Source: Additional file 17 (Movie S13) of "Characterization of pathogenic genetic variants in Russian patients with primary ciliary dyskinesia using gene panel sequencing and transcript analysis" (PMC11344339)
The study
The authors describe 21 Russian families diagnosed with primary ciliary dyskinesia, an inherited disorder of motile cilia. They sequence a gene panel, analyse transcripts, and film living airway cells from each proband.

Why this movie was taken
It is the high-speed recording for proband PCD-#13 II1, a 23-year-old woman homozygous for the missense variant c.436G>C (p.Asp146His) in LRRC6 (DNAAF11), a gene involved in dynein arm assembly. Respiratory epithelial cells were brushed off, suspended in normal saline and viewed under a coverslip by phase contrast with a 40X objective; whether this sample is nasal or bronchial is not stated. There are no fluorescent markers. It is a single view with black bars above and below. The stated camera rate is 124 frames per second, for slow-motion viewing; the time step in this file is not given. There is no clock or scale bar.

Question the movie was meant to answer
Do the cilia on this patient's respiratory cells move, and if so, with what beat pattern and coordination?

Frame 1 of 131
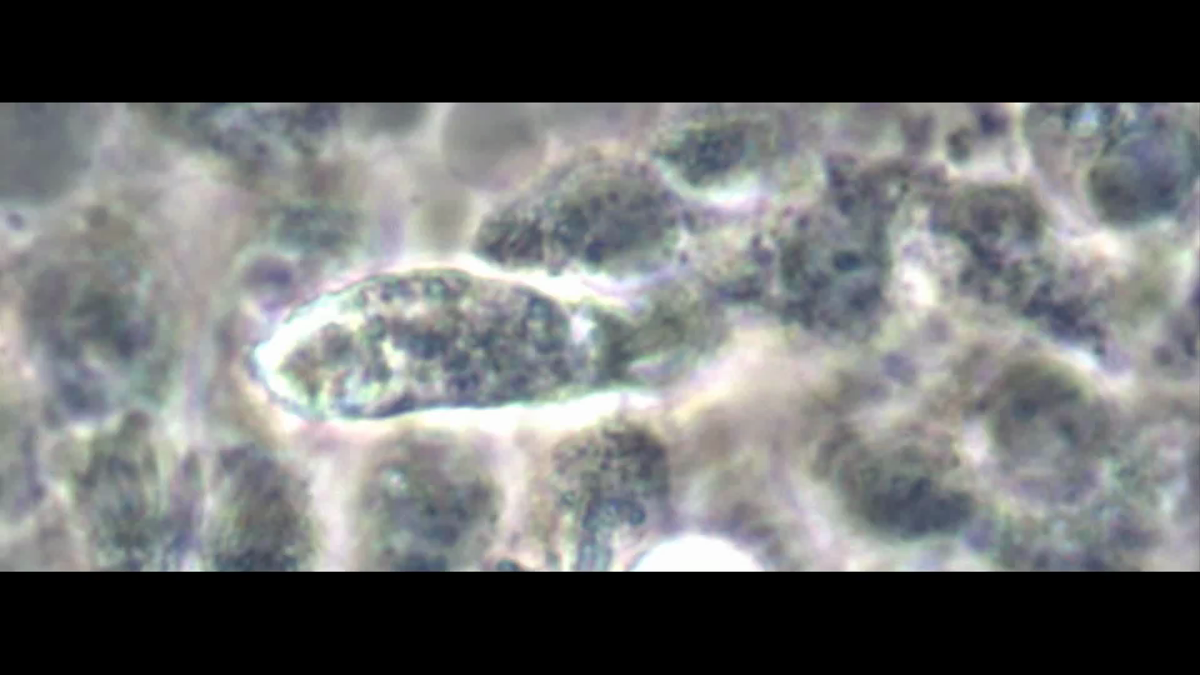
The elongated cell at the centre is probably a single ciliated cell brushed off the airway lining, with a tapered base, a body packed with granules and organelles, and at its blunt end a dense band from which a faint tuft of cilia projects. That band is probably the apical surface, where basal bodies anchor the cilia. Neighbouring cells are rounded or crowded, and their cilia are hard to make out.

In healthy airway, each cilium bends because outer and inner dynein arms, using ATP, slide neighbouring microtubule doublets of its 9+2 axoneme. The cilia of one cell beat many times a second, slightly out of phase, and so push mucus along. DNAAF11 (LRRC6) is not part of the axoneme; it works in the cytoplasm, helping dynein arms assemble before they are shipped into the cilium. In two other families homozygous for this same p.Asp146His change, cilia were built but lacked both arm types, and patients' nasal cells showed no ciliary motion (PMC3602302). The movie tests whether this patient's cilia are arrested in the same way.

For now, the cell has built and kept a tuft, its cilia blurred together into a brush-like fringe leaning away from the apex. So ciliogenesis has at least partly succeeded, but one frame cannot tell stillness from beating.

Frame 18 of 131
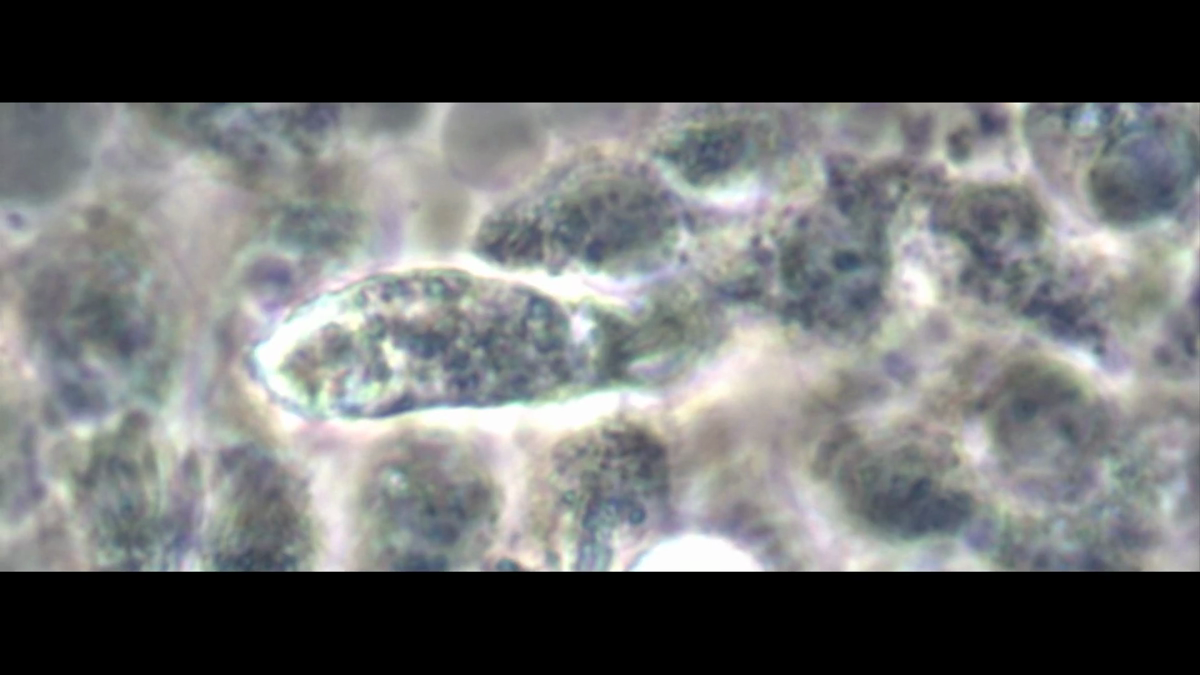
The central cell's cilia show no beat over this stretch: the tuft keeps the same lean and outline from frame to frame, and the streaks within it, probably bundled cilia, do not sweep to and fro. The cell body does not rock, and nearby granules are not carried along, so there is no sign of the fluid flow that a working tuft would drive. If each frame here is one camera frame, the interval lasts about 0.14 s, roughly one or two beats of a healthy airway cilium, so a full-sized stroke should have shown, though a small flicker could be lost in the blur.

This stillness fits cilia that were built but lack enough dynein arms to slide their doublets, as expected if p.Asp146His cripples DNAAF11. It does not prove it: brushing injury, depleted ATP or crowding by neighbouring cells could also stop a tuft, and the stretch is short.

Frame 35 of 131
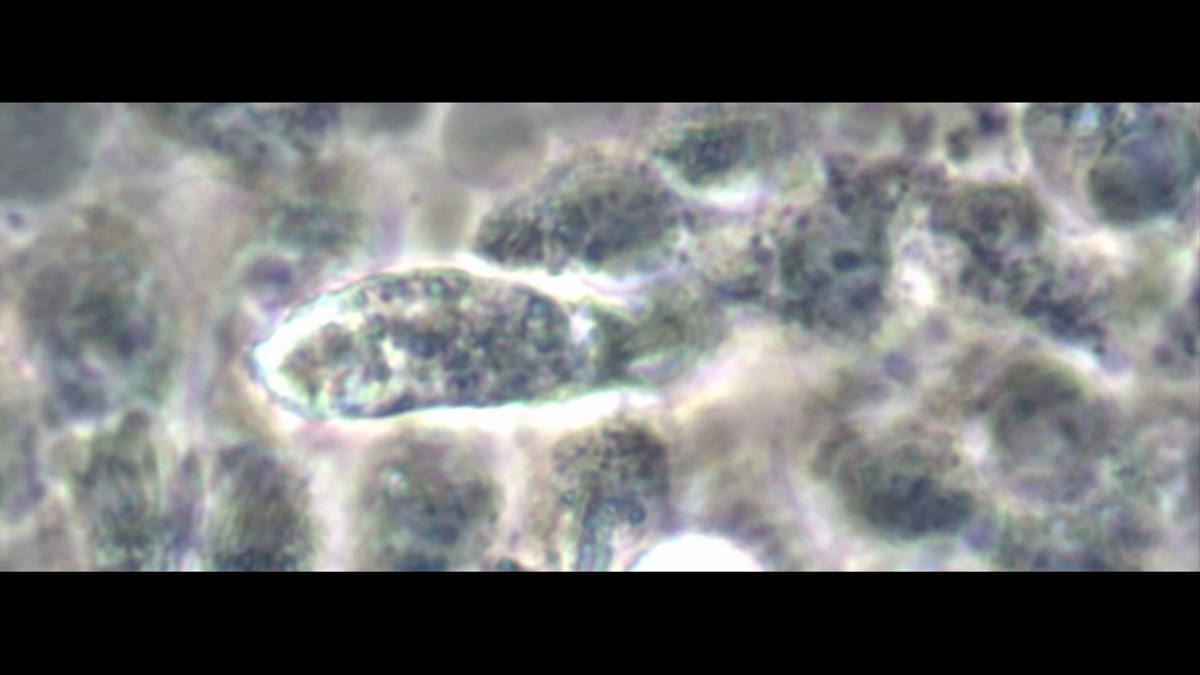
The cilia of the central cell still do not beat. From base to tip the tuft keeps the same lean and its faint internal streaks stay in place, with no bend travelling outward and no recovery stroke. Slight changes in how sharply the streaks show are too small to count as strokes. The cell body stays put, and a tiny free speck in the fluid beside the cell just above only jitters around its place, so no current is carrying it off.

If file frames are camera frames, stillness now spans about a quarter of a second, enough for roughly three or four healthy beats. That makes a chance pause between strokes less likely, but not a longer arrest from injury or lack of ATP. The tuft remains extended without beating, probably because the microtubule doublets and their cross-links stiffen each cilium passively; dynein is needed to bend it, not to hold it out. Motor failure thus remains a good fit, though the images cannot show whether dynein arms are missing.

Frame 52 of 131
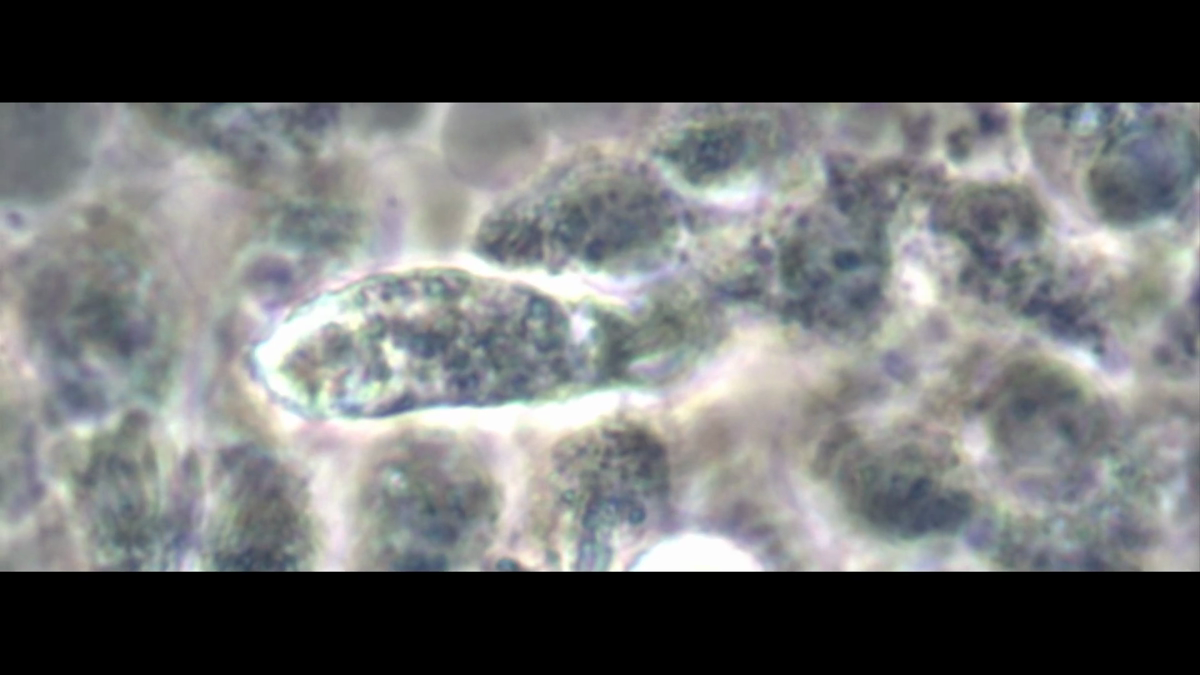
The central cell's cilia stay motionless: the tuft holds its lean, and no bend passes along its streaks. If file frames are camera frames, about 0.4 s has now passed, time for roughly four to six healthy beats. Short oblique streaks at one end of the cell just above, possibly cilia, are equally still. If they are cilia, damage to one cell becomes a less likely cause, though injury or ATP loss across the sample does not.

The free speck near that neighbour, which had been jittering in place, shifts by about 7% of the central cell's length toward that cell's base side, mostly within the first ten frames, and then nearly stops. Brownian motion is the probable cause, because beating cilia should push it repeatedly and carry others the same way, and nearby structures do not follow it. So the fluid there lets small particles move, yet no ciliary current appears, which still fits failed dynein-arm assembly.

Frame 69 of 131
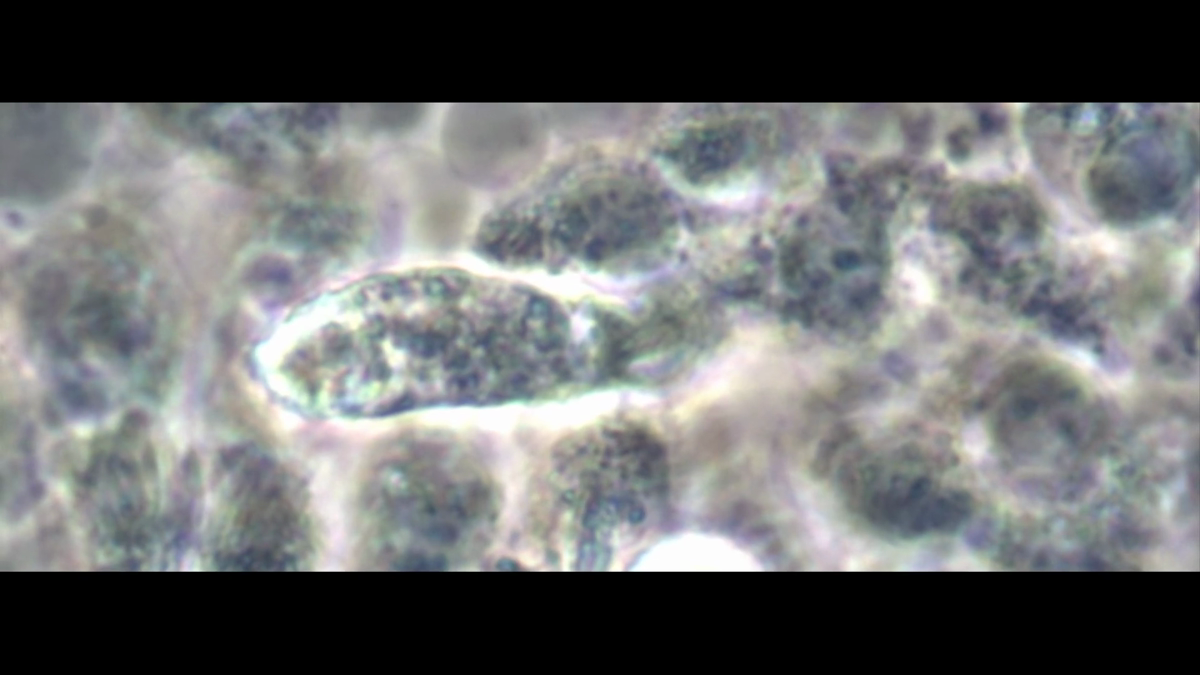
The central cell's cilia still do not beat. The pale cleft between the streaks of the tuft, probably a gap between cilia bundles, keeps its position and width. Cilia beating out of phase would keep opening and closing such a gap, so neither strokes nor coordinated waves are visible. The oblique streaks on the cell above stay equally fixed, and the free speck hovers with no sustained drift.

If file frames are camera frames, stillness now spans a little over 0.5 s, time for roughly five to eight healthy beats. A missense variant can leave a protein partly working, and a few assembled dynein arms might then produce slow or stiff, small strokes. None shows here. That agrees with other people homozygous for p.Asp146His, in whom the outer-arm protein DNAI1 stayed in the apical cytoplasm, the inner-arm protein DNAH7 was not detected, and nasal cilia did not move (PMC3602302). Too few working arms probably reach these axonemes to bend them visibly. Very slow beating or tremor finer than the blur remains possible, as does loss of ATP across the sample.

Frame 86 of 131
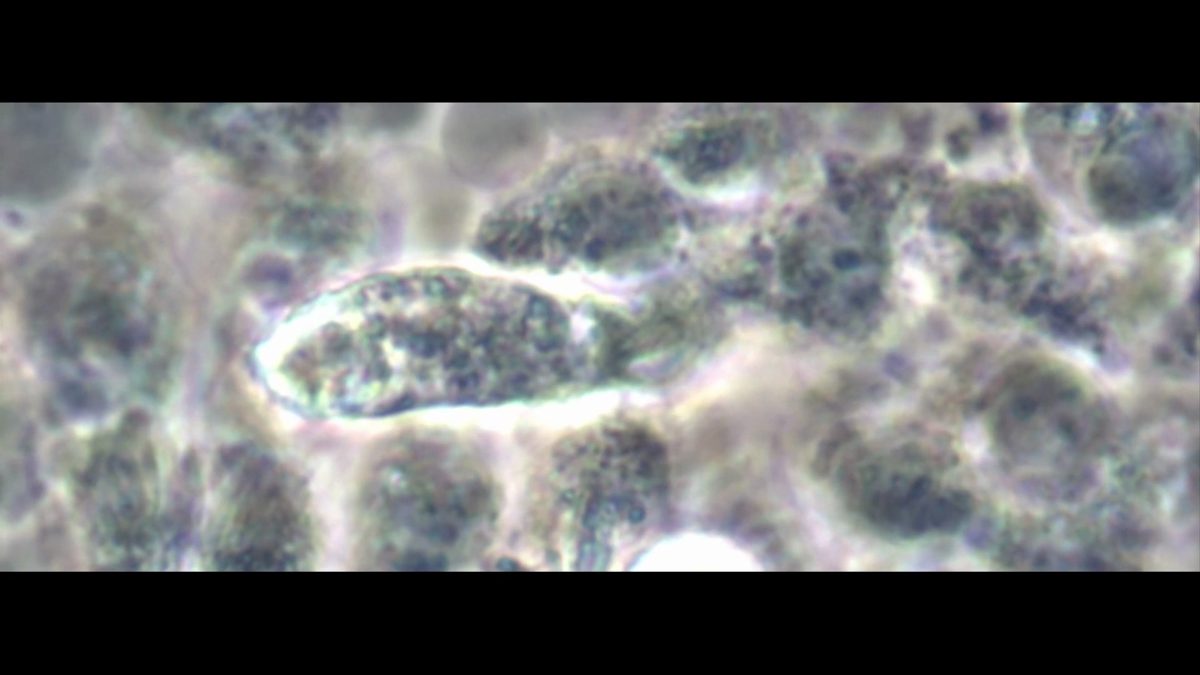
The central cell's cilia remain immotile: the streaks fanning from its apex keep their angles, and the pale cleft beside them neither opens nor closes. If file frames are camera frames, stillness now spans about 0.65 s, time for roughly seven to ten healthy beats. The free speck wanders by about 4% of the cell's length, this time mainly toward the central cell, in a new direction from its earlier shift, as a Brownian particle would.

This stretch helps most with the idea that crowding stops the tuft. Its outer end lies close to neighbouring cells and debris, which could hold the tips. But if dynein were still sliding the doublets, cilia pinned at their tips would probably buckle or twitch along their lower shafts and tug on the cell. Neither the visible bases nor the cell body does so, making simple obstruction less likely than loss of force within the axonemes. That loss could come from unassembled dynein arms, as expected for a DNAAF11 defect, or from lack of ATP; the images cannot separate these, and tremor finer than the blur would escape notice.

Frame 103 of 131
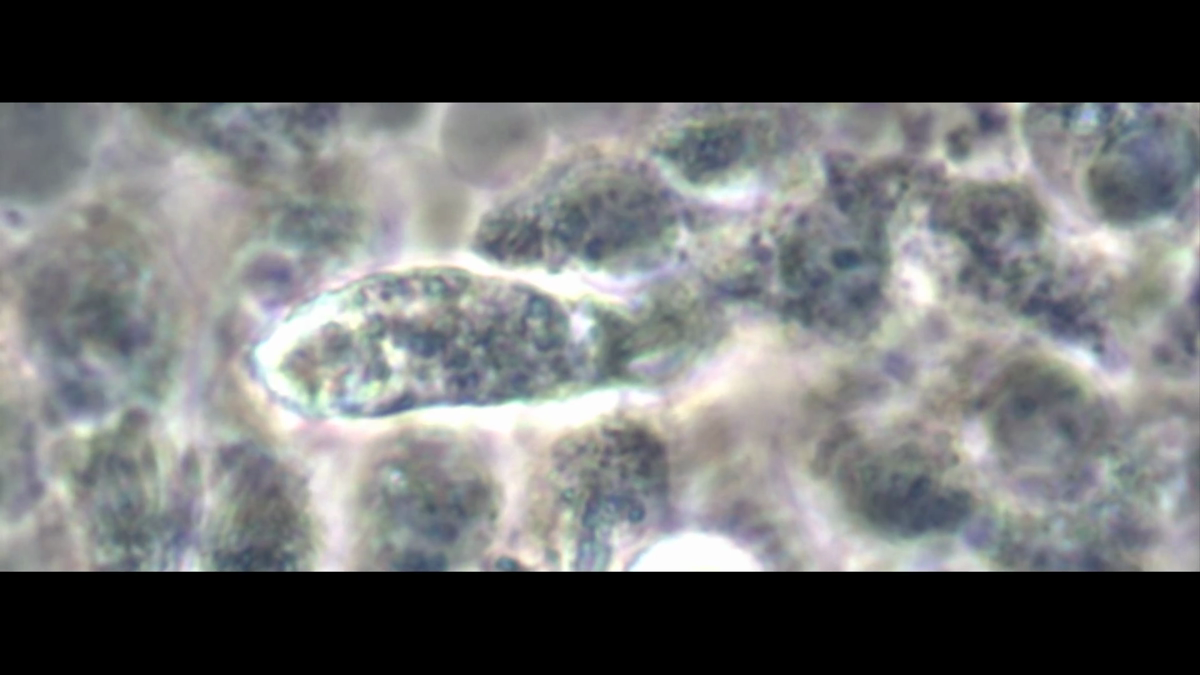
The central cell's cilia still do not beat: the streaks, the pale cleft and the apical band hold their positions, as do the oblique streaks on the cell above. If file frames are camera frames, stillness now spans about 0.8 s, time for roughly eight to twelve healthy beats. The free speck wanders about 3% of the cell's length closer to the central cell, but nothing else is carried with it, so this does not amount to a current.

Two explanations for the arrest would differ mechanically. In other cilia, ATP loss is thought to leave the dynein arms attached and lock the doublets in stiff rigor, whereas axonemes lacking arms should stay more flexible and would sway passively in a current. With no visible current to push this tuft, the movie cannot run that test, so stillness fits both rigor and a DNAAF11 assembly defect.

The cell's smooth outline and its granules, which keep their arrangement, argue against gross rupture during this interval, but they do not show that its ATP supply is normal.

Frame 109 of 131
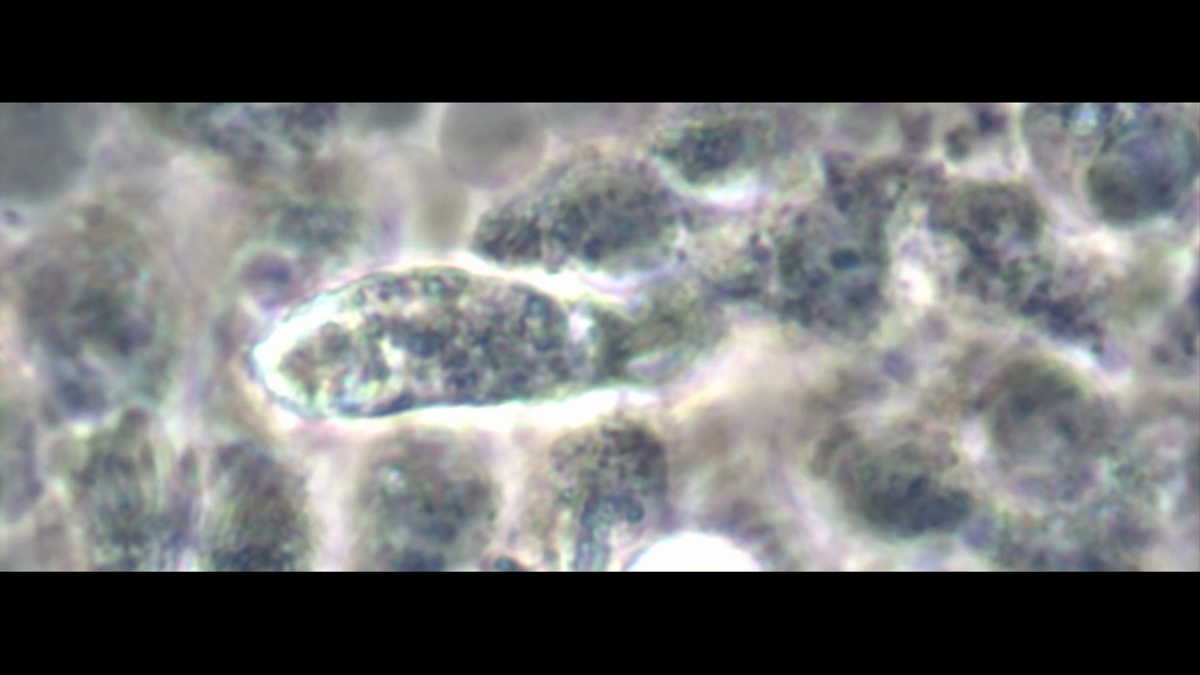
The central cell and its cilia are carried together by a small slide of the whole sample, but the cilia still do not beat. Over these six frames the tuft and the cell body shift by the same amount, about 0.4% of the cell's length toward its base, and the neighbours shift the same way by a similar amount. A nudge to the slide or the fluid layer is the probable cause, since recoil from one cell's cilia would not move its neighbours too. Relative to the cell, the streaks hold their angles and the cleft keeps its width.

If file frames are camera frames, the interval lasts only about 0.05 s, roughly half a healthy beat. That should still carry a beating cilium from one side of its stroke toward the other. At about 8 ms per frame, a normal beat would be sampled some eight to twelve times, so the camera is unlikely to be hiding it by catching the same phase each time.

In other brushings, beating cilia often make a detached cell rock or turn by reaction; here the cell does not rock against its neighbours, which fits axonemes producing little or no force, as expected if DNAAF11 fails to support dynein-arm assembly. Contact with the glass or neighbouring cells could also hold the body still, so this is weaker evidence than the motionless tuft.

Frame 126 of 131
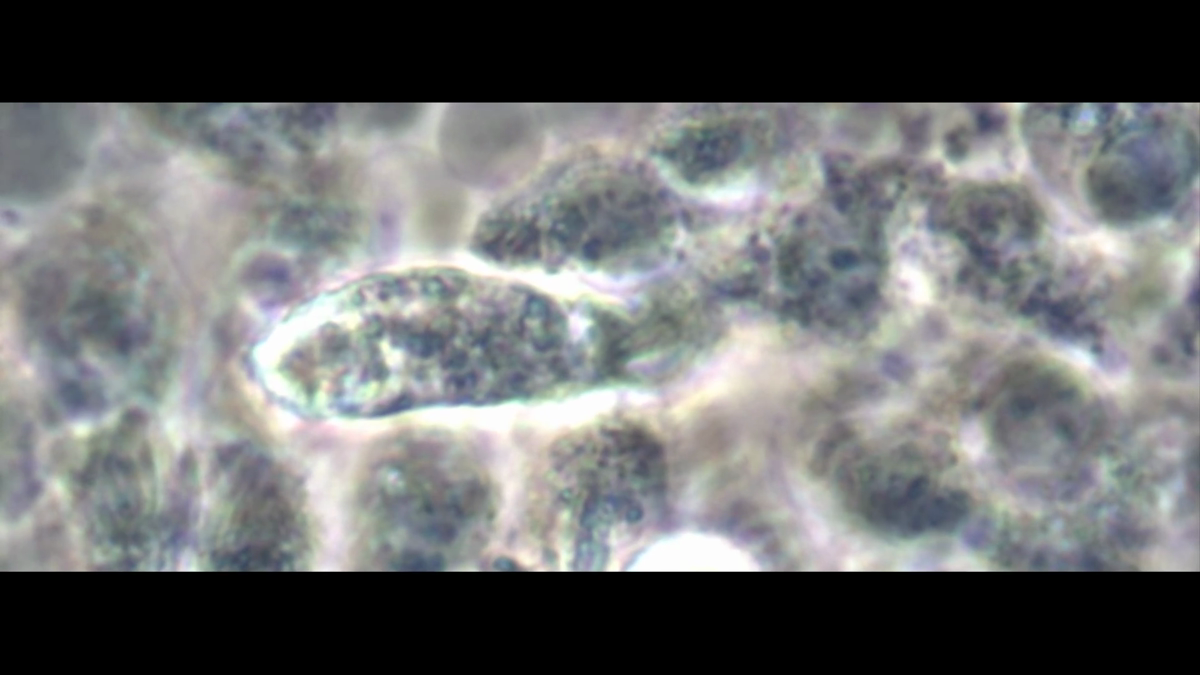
The central cell's cilia still do not beat: the tuft keeps its lean and pale cleft, and the streaks on the cell above stay fixed relative to their cell, while the slide of the whole sample slows. If file frames are camera frames, stillness now spans nearly 1 s, time for roughly ten to fifteen healthy beats. For this tuft, the movie's question has an answer: there is no visible stroke, so there is no beat pattern or coordination to describe. The free speck turns back away from the central cell, so its earlier approach was a random walk rather than a pull toward the tuft's cell.

The granules and bright inclusions in the tapered base keep their arrangement. In dying, swollen cells, granules often jiggle freely as the cytoplasm thins; their stillness here suggests a crowded, intact cytoplasm, though 0.14 s is short and this says little about ATP.

Cilia that are built but immotile are what a failure of DNAAF11-dependent dynein-arm assembly would produce, and what was found in other people homozygous for p.Asp146His (PMC3602302). With only one clear tuft here, confirming that cause in this patient needs other cells, electron microscopy or dynein staining, and cilia supplied with ATP.

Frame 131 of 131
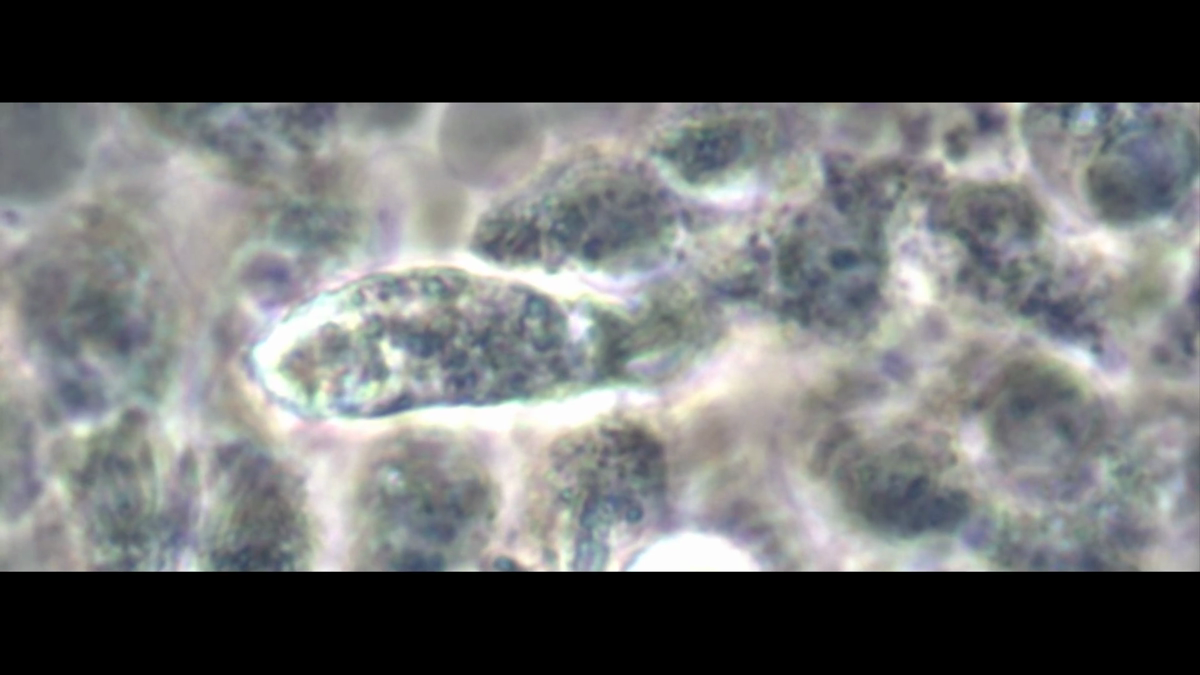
The central cell's cilia end the movie as they began, without a visible beat. Over these last five frames, about 0.04 s if file frames are camera frames, the streaks and pale cleft of the tuft stay in place, as do the small dark bodies between its outer end and the neighbouring cells; only the free speck continues its random wandering. This interval is shorter than one healthy beat, so it adds little alone, but it completes about 1 s with no stroke and no sustained current. Once the slow shift of the whole sample is allowed for, the tuft flickers no more than the rest of the field, and a shared sway of even a thousandth of the cell's length at a normal beat rate should have stood out.

If the same arrest holds across this patient's airway, mucus would not be carried by cilia and would have to be cleared mainly by coughing, which in PCD generally leads to chronic infection. The movie shows only the cellular step: cilia built and extended, but not bending. Failed dynein-arm assembly through p.Asp146His is the probable cause, given the same arrest in other families with this variant (PMC3602302), with sample-wide injury or ATP loss not excluded.

